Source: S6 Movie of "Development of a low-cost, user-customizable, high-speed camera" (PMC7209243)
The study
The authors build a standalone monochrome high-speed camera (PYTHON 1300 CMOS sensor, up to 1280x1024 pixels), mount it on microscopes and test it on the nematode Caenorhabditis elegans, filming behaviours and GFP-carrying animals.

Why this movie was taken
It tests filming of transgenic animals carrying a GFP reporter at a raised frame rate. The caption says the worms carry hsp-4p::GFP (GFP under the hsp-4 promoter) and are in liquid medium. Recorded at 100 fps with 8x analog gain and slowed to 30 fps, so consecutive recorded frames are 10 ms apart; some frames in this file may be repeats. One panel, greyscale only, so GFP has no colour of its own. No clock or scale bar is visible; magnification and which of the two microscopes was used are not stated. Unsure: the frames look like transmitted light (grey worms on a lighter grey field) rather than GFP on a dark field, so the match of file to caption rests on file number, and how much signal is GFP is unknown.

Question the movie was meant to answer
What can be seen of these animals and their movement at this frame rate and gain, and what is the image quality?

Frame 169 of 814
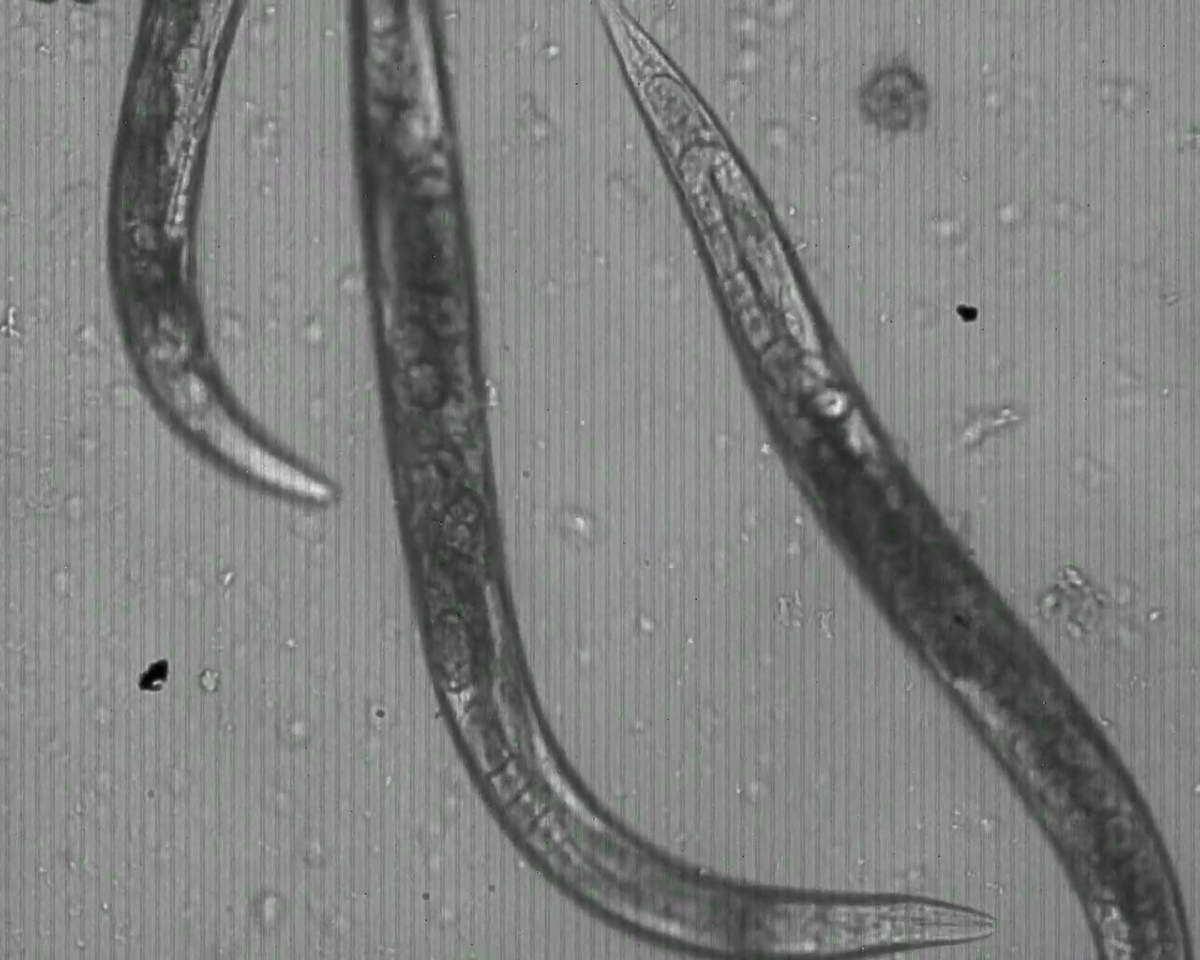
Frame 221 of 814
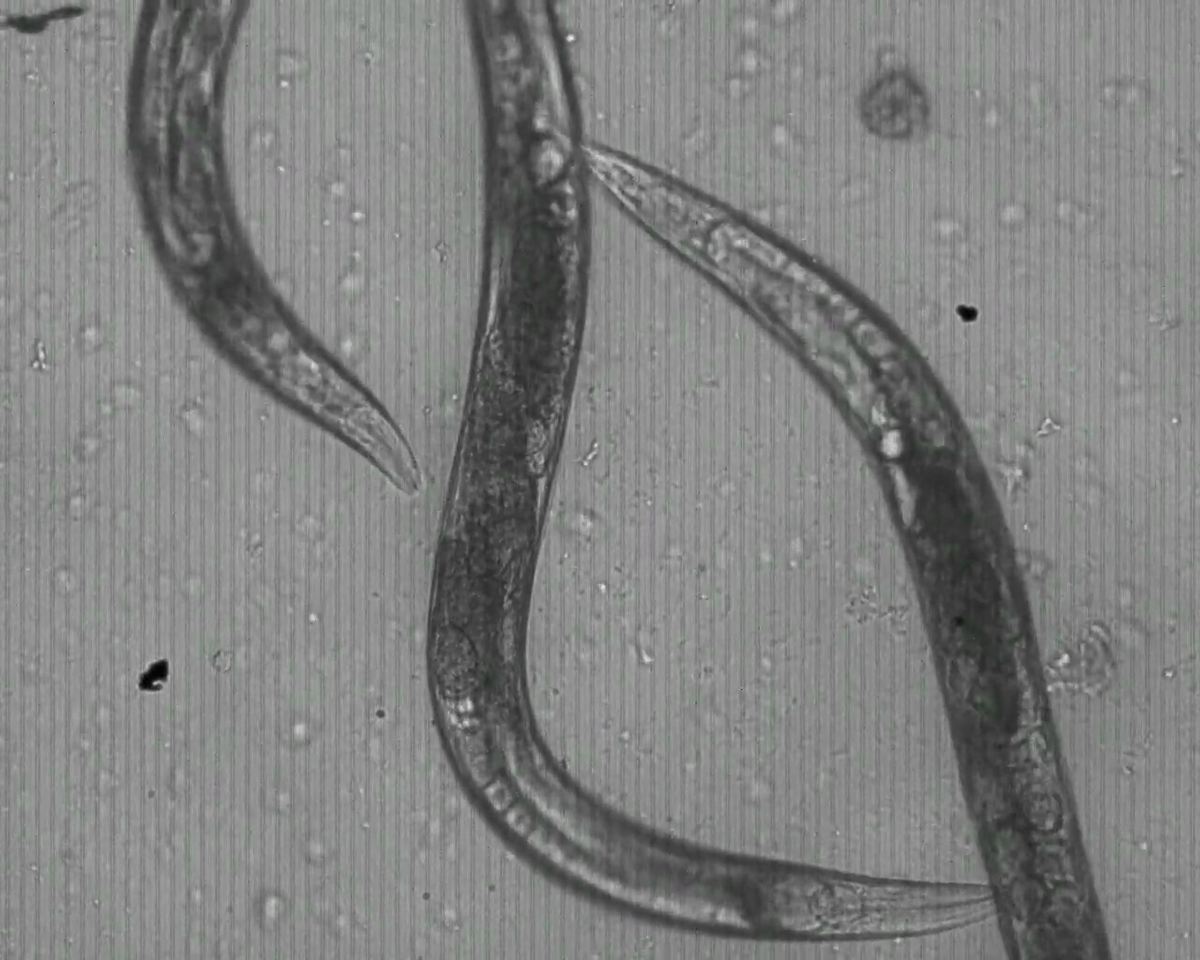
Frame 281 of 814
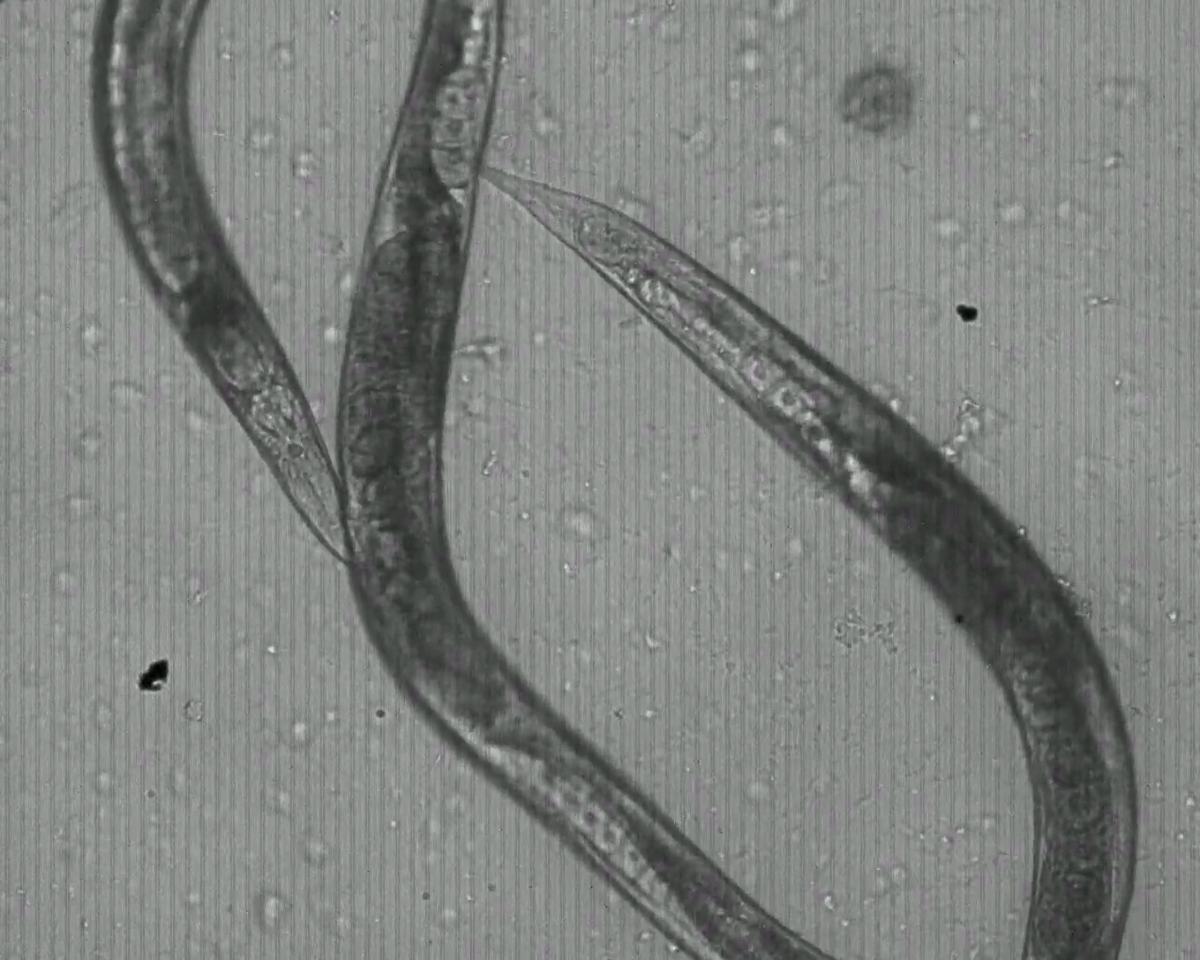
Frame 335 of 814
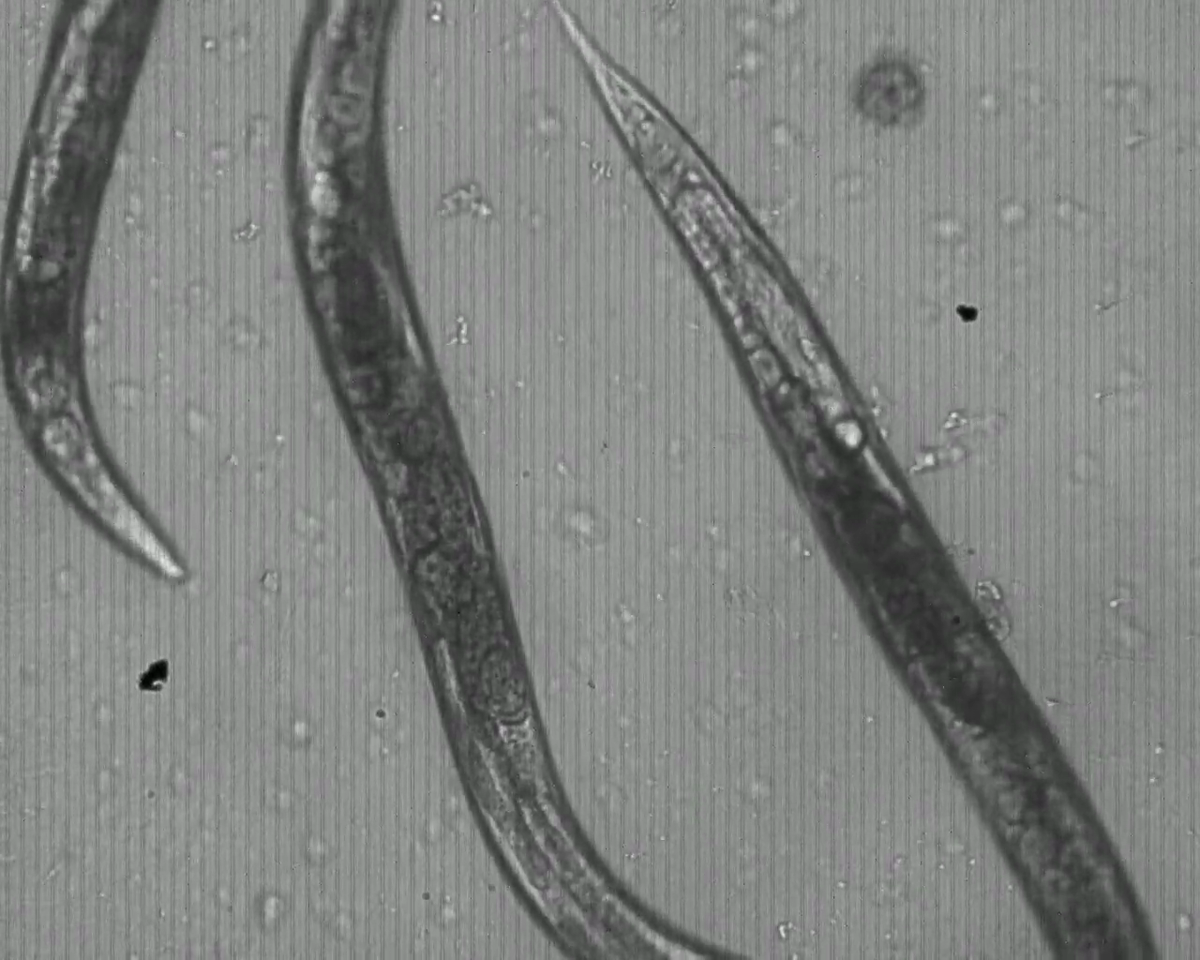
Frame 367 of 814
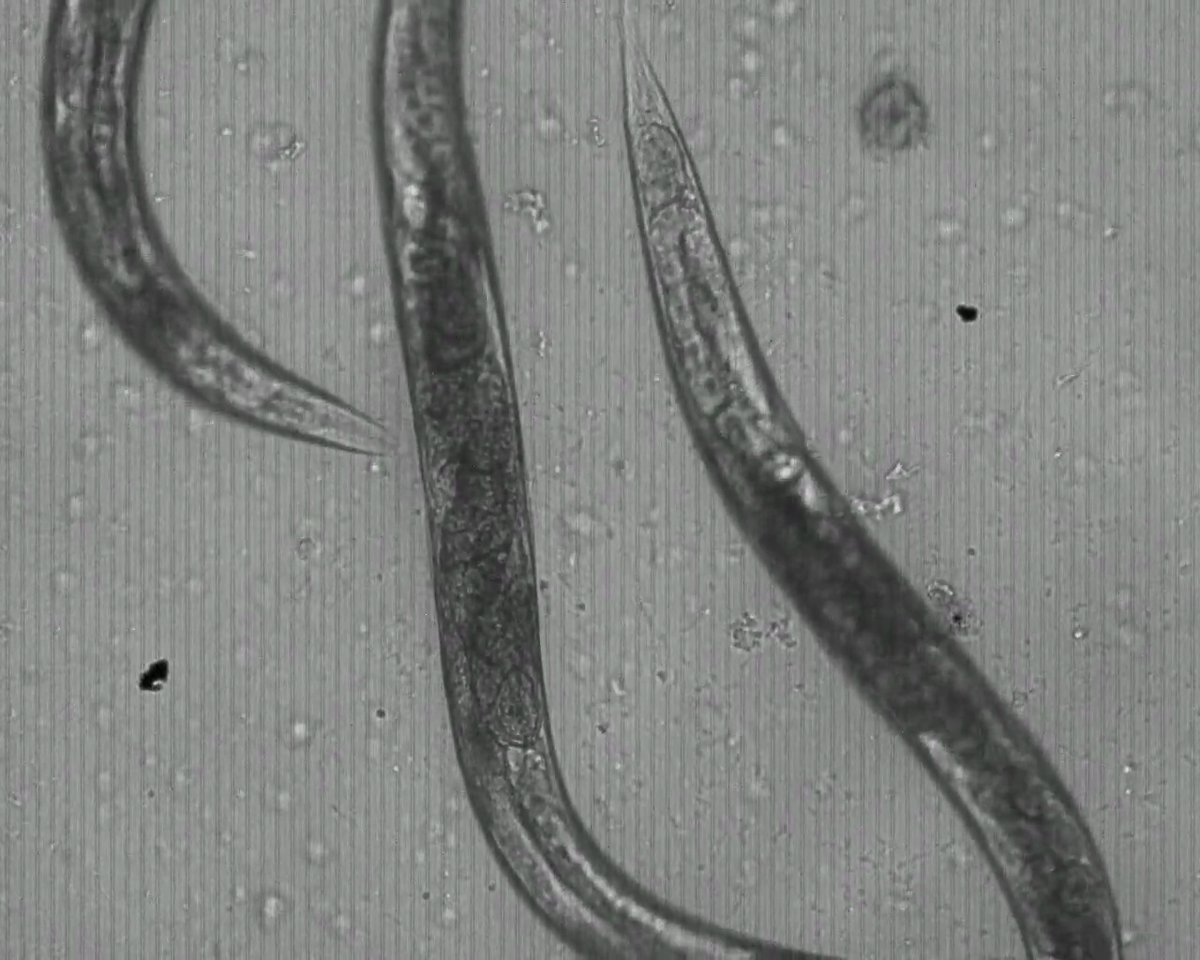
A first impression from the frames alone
The body rocks about its long axis by roughly half a turn, in step with the bends. Seen: the bright body and the oocyte-like row lie on opposite flanks and swap together. The bright body is on the concave flank with the row outside at about 209-233, 418, 627 and 813. The row is on the concave side at about 279 and 673-720, with the bright body toward the outer flank at 720. Two landmarks crossing in opposite directions indicate true rotation rather than shear or sideways tilt. It goes back and forth about every 195 frames. Established: C. elegans bends mainly dorsoventrally, and roller mutants turn persistently in one direction. Inference: bend and twist are coupled, giving a three-dimensional stroke. Rocking argues against a simple roller phenotype. The cause could be neural (unequal left and right muscle quadrants), passive twist, or contact with a surface.

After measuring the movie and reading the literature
Likely roller worms spin fully, not rock
One worm really does turn about its long axis once per bending cycle, more likely as a steady full spin than as rocking, and this file is almost certainly the paper's own "Rolling phenotype" movie published under the wrong number.

What could not be tested comes first. The paper gives no roller genotype, head and tail are not secure, landmark depth is not measured, and most of the body is out of frame, so cause, handedness and exact bend phase are untested. All measurements are from one of three worms.

In that worm the exchange is real. A row of compartments and a bright body sit mostly on opposite flanks and swap with a period of 194-196 file frames. Straightened kymographs show it over about 1.8 cycles, with one-period similarity 0.71-0.81; another cycle, 627-813, has the same order of views by eye. A second worm appears to change flank, by eye only.

Rocking and spinning predict different things. A rocking body must show the same views again in reverse after each turning point; a spinning body shows its mirror image half a turn later. Mirrored matches are strong, 0.83, 0.88 and 0.94: in 3 of 3 measures they beat the best of 56 noise-matched rocking simulations (0.81), while 28 turning simulations reach 0.72-0.87. The evidence is not all one way. Time reversal with speed warping scores 0.58, 0.56 and 0.70, below the rocking medians of 0.80-0.84 but overlapping their minima (0.57-0.70). My first, noise-free simulation made that test look cleaner than it is, and frame-order correlation turned out not to separate the motions at all. Changes in sharpness of the row between crossings fit opposite depths, but the whole body also moves through focus. I put continuous one-way rotation at about 0.88 and rocking at about 0.09.

The source paper supplies the likely reason. This file carries the S6 caption, fluorescent worms in liquid, yet is bright-field. The file named S5, captioned 'Rolling phenotype', is dark-field fluorescence of thrashing worms. The text promises 'real time rolling' in S3-S5 and fluorescent worms in S6. The two files have almost certainly been exchanged. At the S5 caption's 211 fps a turn lasts about 0.92 s. Fig 7 and Fig 8 show no rolling panel.

Such motion is known. rol-1 worms have a helically twisted cuticle and roll and circle; rol-6 is a standard roller marker. A dorsal-ventral wave in a twisted body would be expected to lock roll to the bend; that mechanism is inference here. Mating and defecation movies (2 of 4 opened) keep organs on one flank, but those worms hardly travel, so they are weak controls.

The first reader's flank exchange stands; the half-turn rocking, and the argument from it against a roller, are not supported. What is left as new is a period from one worm and a probable labelling error.

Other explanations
1. Rocking by about half a turn: about 0.09. For: warped time-reversed similarity 0.56-0.70 overlaps the bottom of simulated rocking (minima 0.57-0.70). Against: 2 of 3 measures lie below nearly all rocking runs, mirrored matches 0.83-0.94 exceed all 56 rocking runs, and the file appears to be the Rolling movie.
2. Passive twist from contact or coverslip in non-roller worms: about 0.03. For: worms overlap. Against: exchange continues when this worm is clear of others (319-367).
3. Organ shifting or shear without body rotation: <0.02. Against: whole-image mirror views and crossing streaks at several body levels.
4. Focus, splice or display artefact: <0.01. Focus varies with phase but does not move landmarks from flank to flank; no repeated or spliced frames stood out.
Unequal left-right muscle drive is a cause, not a separate motion; this movie does not test it.

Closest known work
Nearest: PMC7341120 (opened at passages): rol-1 causes helical twisting of the adult cuticle, with motion along the short axis, gyration on agar, and 'dramatic rolling and circling'. Same behaviour class; it differs in genotype (unknown here) and in not tracking internal landmarks in the passages read. PMC7209243 (source, opened): reports a rolling movie without measurement. PMC6892501 (opened at passages): rol-6(su1006) is a widely used dominant roller marker with a cuticle defect. PMC13370748 and PMC4099128: search openings only (twisted rol-6 worms; abrupt flips in lethargus). Left as new: only the measured period and mirror half-period of one worm, and the probable file exchange.

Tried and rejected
Independent left/right edge tracing failed in 20 of 91 frames and was replaced by a joint taper-constrained fit. The far level u150-180 was unstable and not used. The noise-free simulation was too favourable to my reading and was replaced by noise-matched asymmetric and bilateral, even and uneven simulations. Spearman frame order, lag-averaged mirrored r, mirrored reversal and landmark lead are not treated as decisive. Stripe noise does not tell which file had 8x gain.

